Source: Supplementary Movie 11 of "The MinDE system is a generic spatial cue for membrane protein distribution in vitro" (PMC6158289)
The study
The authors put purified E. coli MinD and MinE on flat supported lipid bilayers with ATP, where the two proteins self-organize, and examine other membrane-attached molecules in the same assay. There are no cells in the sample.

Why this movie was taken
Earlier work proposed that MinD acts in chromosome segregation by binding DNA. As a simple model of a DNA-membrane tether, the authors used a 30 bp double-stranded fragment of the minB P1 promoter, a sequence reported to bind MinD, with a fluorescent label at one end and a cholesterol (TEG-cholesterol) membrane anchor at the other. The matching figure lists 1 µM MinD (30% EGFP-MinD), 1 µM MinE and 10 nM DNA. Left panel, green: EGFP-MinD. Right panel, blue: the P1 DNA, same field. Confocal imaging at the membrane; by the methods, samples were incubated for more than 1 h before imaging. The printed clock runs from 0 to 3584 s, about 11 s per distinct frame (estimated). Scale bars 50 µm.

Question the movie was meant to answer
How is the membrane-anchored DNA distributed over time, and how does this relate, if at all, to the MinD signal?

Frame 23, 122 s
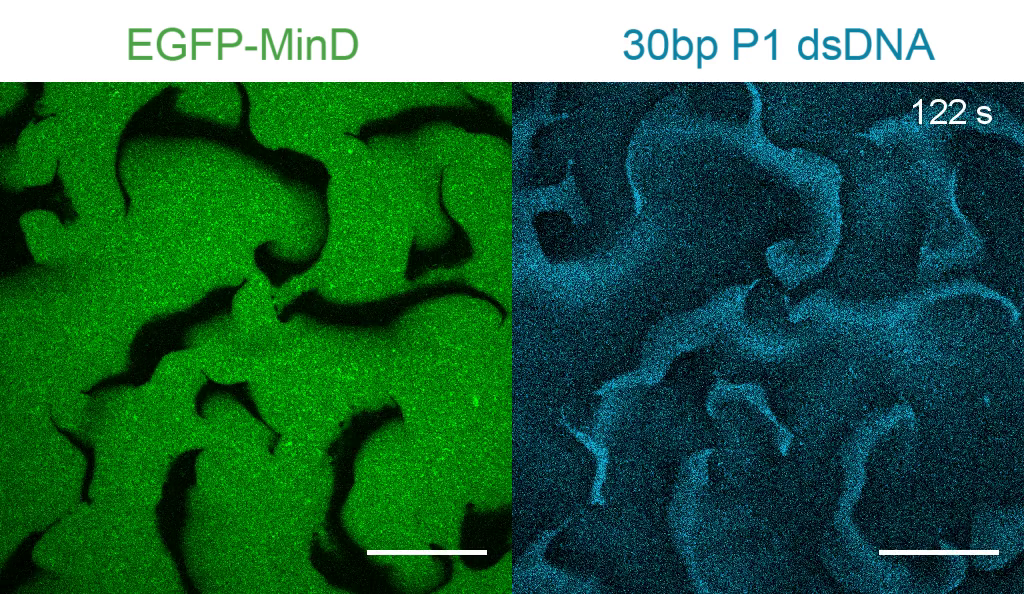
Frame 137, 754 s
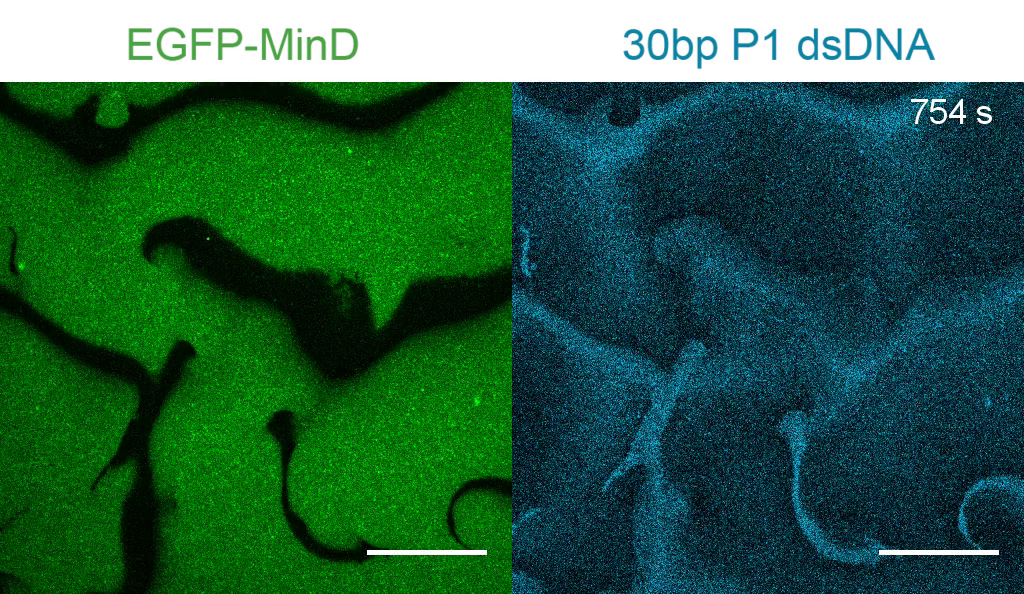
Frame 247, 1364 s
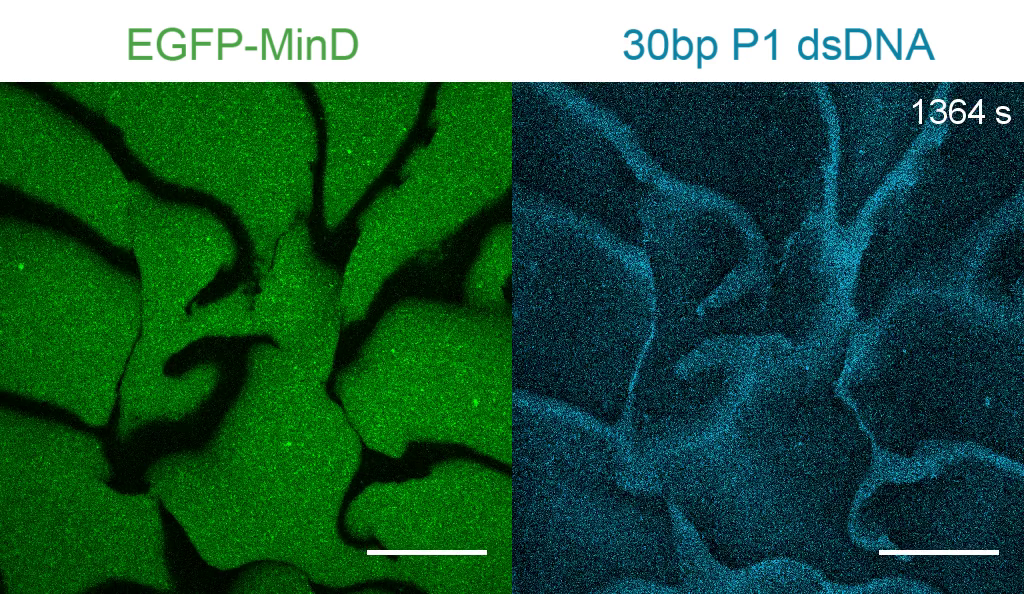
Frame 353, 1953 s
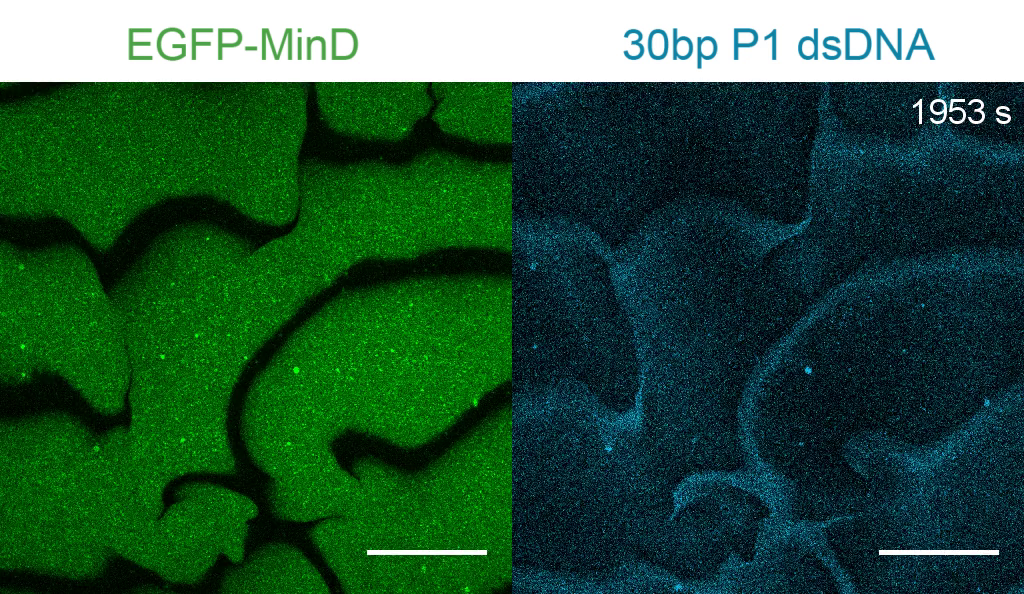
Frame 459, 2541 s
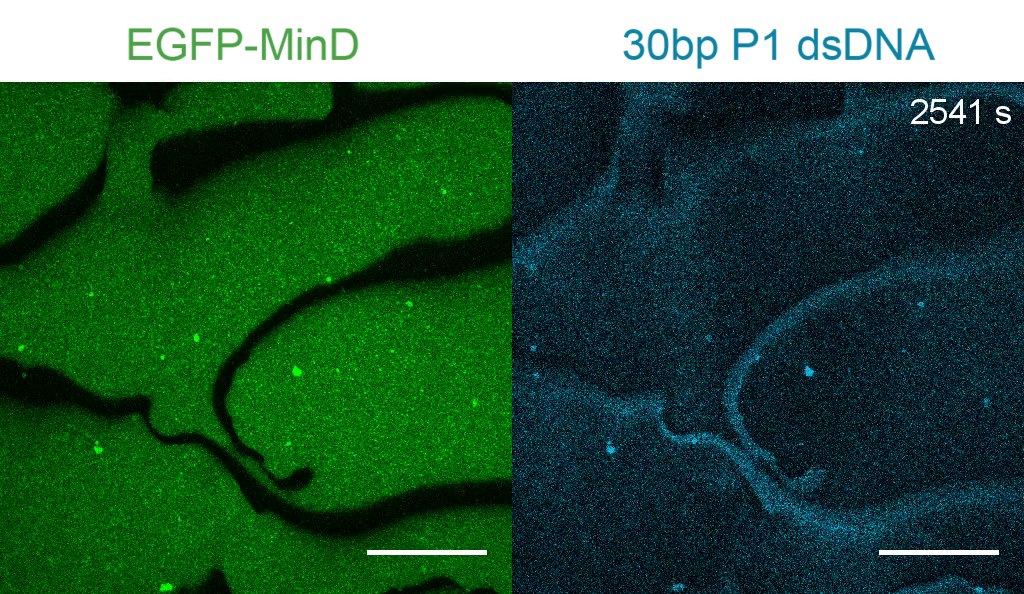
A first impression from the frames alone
MinD is sometimes released through rows of tiny holes that perforate a domain, rather than by erosion of its edge. Seen: at 1020 s a MinD lobe has a serrated boundary made of separate MinD-poor dots. Isolated dots lie between the hook and the V-shaped gap at 1220 s, and dotted or dashed lines appear near junctions at 1364 and 1642 s. Known: MinE-stimulated release is normally pictured as a smooth rear that invades MinD cover. Inference: a strip that was refilled at one time, perhaps along an old seam, may reach the release threshold almost together, so micron-scale holes open in a row and then join. The notes describe patchwise release but not that the holes may follow lines. If they retrace earlier seams, the membrane-bound proteins carry a positional memory of about one cycle. Unlabelled MinE and small spot size leave the cause open.

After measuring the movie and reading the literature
MinD holes often open on old refill lines
When a sheet of the bacterial protein MinD leaves a membrane, a very small share of it opens first as tiny holes ahead of the main edge, and about seven in ten of these holes lie on lines where stretches of the sheet that had refilled at different times meet, although most such lines do not reopen first.

MinD cover is normally lost when a MinD-poor gap sweeps across it. The first reader saw holes opening ahead of gaps, in rows, and guessed that they retrace old seams.

Limits first. MinE is unlabelled, every movie tested carries a membrane cargo, and the one regular-wave movie opened is too coarse. Cause is therefore untested. A direct test also went partly against the idea: of 815 seam points chosen without regard to holes, only 20% release ahead of both sides (1% of 816 other points), and 13% release last on some axis. Most seams do not reopen first.

The holes themselves are real. At 1020, 1220, 1364 and 1642 s, dots appear in intact MinD and soon join a gap. Of 159 isolated openings, all 159 were followed by release. DNA, imaged in a second channel, is about 1.7 times its surroundings in them, and at 1642 s the two channels alternate along the row (r = -0.68).

They are placed non-randomly. I mapped the time since each pixel was last MinD-poor and marked steps of at least 4 frames (about 44 s) as seams. Of 132 holes, 94 (71%) lie within 2 px of one, against about 5.5% of matched points about to release. By event it is 73% (95% 64-81%; 96 events). Cover there is about 100 s old. The bias repeats in 3 of 3 movies tested: 56 of 95, 29 of 51 and 158 of 207, with controls of 26%, 2% and 13%. It is thus not specific to P1 DNA or its cholesterol anchor.

The link is mainly with unfinished refilling. Of holes with a detected earlier MinD dip, 76 of 84 are on seams; of those never dipped, 18 of 48, still above control. The plain account is that some seams refill incompletely and cross the release threshold early; many elongated cases may be thin gaps re-widening. A stronger memory, surviving full recovery, is possible but rests on the smaller group.

Corrections to the first reader: separate holes are 0.33% of released area, so they supplement edge advance. The 1020 s arc is off any abrupt seam and parallels a smooth refill contour. Only 44% of round holes are on seams.

The source paper's passages and Figs 6, 7, S8 and S17 show cargo at collision lines, not where MinD release starts. Related Min papers opened do not describe it in the passages read. Faster imaging with labelled MinE and no cargo would decide.

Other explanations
(1) Thin gap that never fully closes and re-widens: about 50% for the elongated cases, overlapping with the best account. For: 88% of elongated openings on seam, persistent dips, a check split. Against: 18 of 48 never-dipped holes are still on seams (control 5.5%); same subset in other movies 25 of 59 (control 26%), 6 of 24 (2%), 48 of 80 (13%). (2) Shot noise or compression: under 5%. Against: 159 of 159 followed by release, opposite DNA signal; dot spacing may still be affected. (3) Fixed bilayer defects: about 10% contribution; positions recur 22% vs 11% control, but DNA rises in holes. (4) Cargo at collision lines displaces MinD: about 10%. For: DNA/ring 1.10 at t-3 and 1.17 at t-2. Against: in Movie 4 cargo is not raised beforehand (0.966 at t-3), and in Movies 12 and 13 only 1.02-1.03. Not excluded without a cargo-free movie. (5) Fast front advance between frames: about 10%. Against: 80% of 79 holes more than 12 px from a large gap are on seams. (6) Phase waves: strips refilled together release together with no seam memory: about 30% as cause of off-seam holes and rows such as 1020 s.

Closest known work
Nearest opened: PMC6158289 (source): cargo accumulates on collision interfaces. Same kind of lines, but about cargo, not where MinD next comes off. PMC8175580 (opened, passages): phase waves, standing-wave chaos and defect-mediated turbulence of Min in vitro; local phase carries over, but no hole rows or seam reopening in the passages read. PMC3854456 (opened, passages): MinE staying on the membrane; a possible carrier, no seam test seen. PMC5473585 (opened, passages): MinE membrane-binding mutants; nothing on collision lines found. PMC6117030, PMC9883515 (search openings only, not opened): geometry, bulk flow. Left as new: the measured link between isolated openings and refill-age seams. The search covers titles and abstracts of open papers, so absence in print is weak evidence.

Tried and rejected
Bright-speck mirror count (2422) as noise null: rejected, the right tail is skewed by shot noise and static aggregates. Hole age relative to ring: median 0, so holes are not simply in older cover. 'Seams as a rule reopen first': rejected, 20% of 815. Fixed-site pinning: mild excess only. MinD-DNA anticorrelation one frame before opening: inside null. Round, isolated, no-dip holes: 40% of 10, too few. Movie 14 as regular-wave control: too coarse. A first run of the unselected seam test failed from a code error and was rerun.

